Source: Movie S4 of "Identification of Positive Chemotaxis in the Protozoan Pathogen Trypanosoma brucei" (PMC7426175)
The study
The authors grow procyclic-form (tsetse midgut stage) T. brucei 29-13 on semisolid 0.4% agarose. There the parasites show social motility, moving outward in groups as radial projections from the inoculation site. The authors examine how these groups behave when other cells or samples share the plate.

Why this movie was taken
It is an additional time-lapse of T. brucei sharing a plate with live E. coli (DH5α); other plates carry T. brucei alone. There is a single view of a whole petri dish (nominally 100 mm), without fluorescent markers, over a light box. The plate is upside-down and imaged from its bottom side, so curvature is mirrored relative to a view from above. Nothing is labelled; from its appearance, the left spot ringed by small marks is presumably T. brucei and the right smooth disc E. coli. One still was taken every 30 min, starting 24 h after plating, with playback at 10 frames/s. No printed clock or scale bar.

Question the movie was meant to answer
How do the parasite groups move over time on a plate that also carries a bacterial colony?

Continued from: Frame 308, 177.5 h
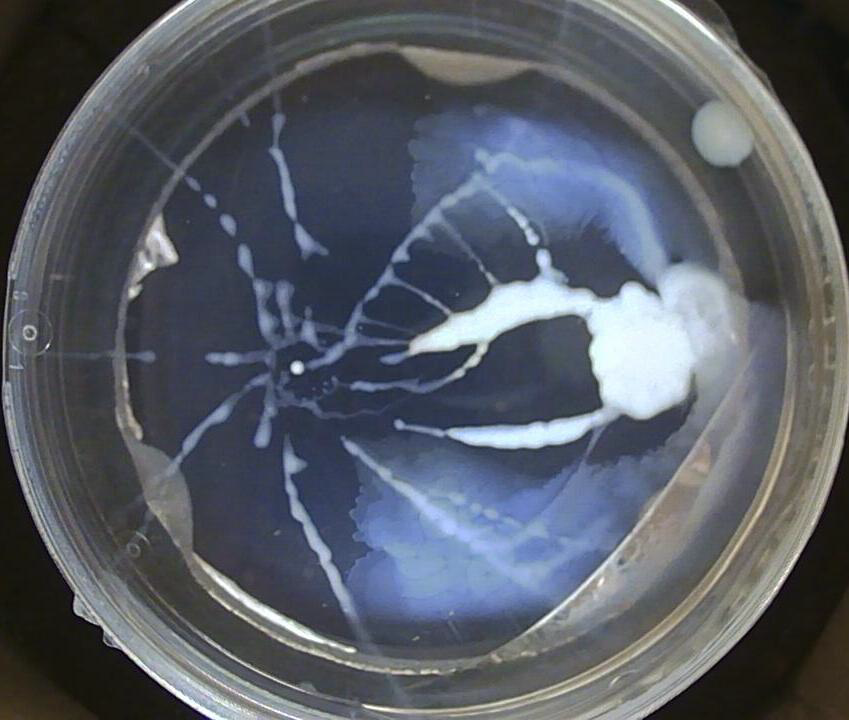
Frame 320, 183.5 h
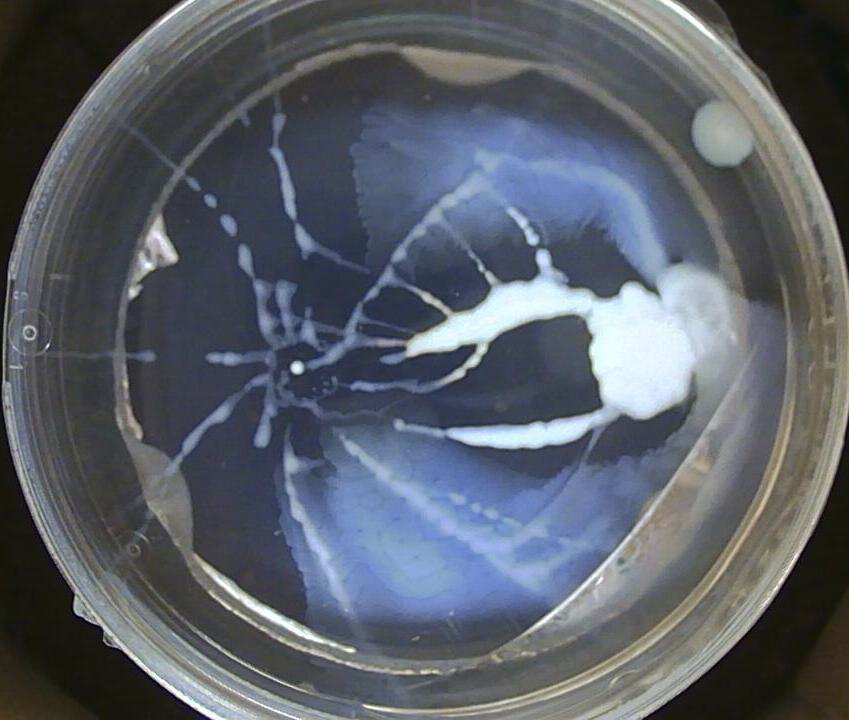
The bacterial film, presumably *E. coli*, crosses a trypanosome column without stopping and then uses it as a route. A thin lobe jumps about 3 mm to the nearest lower column by 178.5 h and appears on its far side by about 179.5 h. It then climbs roughly 1 cm along the outer flank in about 4 h, while spreading only a few millimetres sideways. Fluid held against the dense column probably draws or carries bacteria along it. This refines my open-gel picture: parasite tracks can also guide the fast film. The column survives as a ridge with blurred edges; parasite dispersal is possible.

The upper film advances about 7 mm, bringing its probable attractant closer. A stalled upper column responds: its inner-end bud draws into a thread about 5 mm toward the film and ladder, fastest after about 181.5 h, fitting a steepening cue. The opaque bands barely lengthen, but the threads joining the upper band become denser near it, consistent with backflow. Far-side groups hardly change.

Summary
Procyclic *T. brucei* move over agarose as dense groups, probably sustained by division and by cells swimming in surface fluid. *E. coli* shares the gel and probably releases a diffusible cue. From 24 to about 44 h, parasites gathered in a ring of groups and thickened. By 64.5 h, slender projections were advancing outward at about 0.8 mm/h, stretching and detaching from the ring. Two bacteria-facing groups then curved into the colony at about 91 and 100–101 h. Roughly 17–20 h after contact these two columns became opaque, starting inside them up to several millimetres from the colony, probably because bacteria were carried in and multiplied. A branch of the longest projection made a near right-angle turn and reached the colony's bulge by 133.5 h, and hazed from its colony end within about 6 h. From 146 h, the central group and several side buds ran to the opaque upper band, often accelerating near it. From about 156 h, a thin film, presumably bacterial, crossed open gel at over 1 mm/h and by 183.5 h covered much of the lower and upper plate. Far-side groups changed little, though several ran on past the lit window.

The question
The parasite groups first radiate roughly evenly, then those within reach of bacteria turn toward them, speed up and make contact. The movie shows this movement clearly, but not its cause. The 24 and 64.5 h frames show no convincing bias. At 124.5 h, two columns have curved into the colony from opposite sides. At 156 h, a third has turned sharply into it, while the central group and a new branch join the upper band; at 183.5 h, more threads do. On the study's parasite-only plates columns mostly bend to one hand. Here the upper column, the third branch and the side threads turn against that hand, toward bacteria, which strongly suggests attraction. A second plate with *E. coli* shows the same contacts, opaque bands and ladder of threads. The cue itself is not measured, so wetness, nutrients and mutual avoidance remain possible contributors.

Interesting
1. The first two columns to touch the colony turned opaque from within, leaving the lower column's neck beside the colony thin, whereas most untouched ones stayed faint, as on parasite-only plates. Parasites may open wet routes that bacteria colonise, so attraction could cost them territory. I am fairly confident of the pattern, less of the cause. Fluorescent *E. coli* and trypanosomes, with sampling for live cells along a column, would test it.

2. Flank buds became new leaders, mostly on the bacteria-facing side, and some tips sped up to 2 mm/h or more near their target, against about 1.1 mm/h on a parasite-only plate. Branching itself occurs without bacteria, but its aim here suggests that parasites along a column sense a gradient locally. Confidence is moderate, since wetter gel could also speed them. Single-cell imaging and a point source of bacteria-conditioned medium would help.

3. The late film outran colony growth and climbed along a column. It may be swarming, surface flow or a contaminant; the second *E. coli* plate shows no comparable film over open gel. A separate, unexplained round colony also grew near the dish wall, beyond the lit window, where film and parasite columns reach too. I am unsure of the film's identity. Sequencing it, and repeating with flagella-less *E. coli*, would decide.

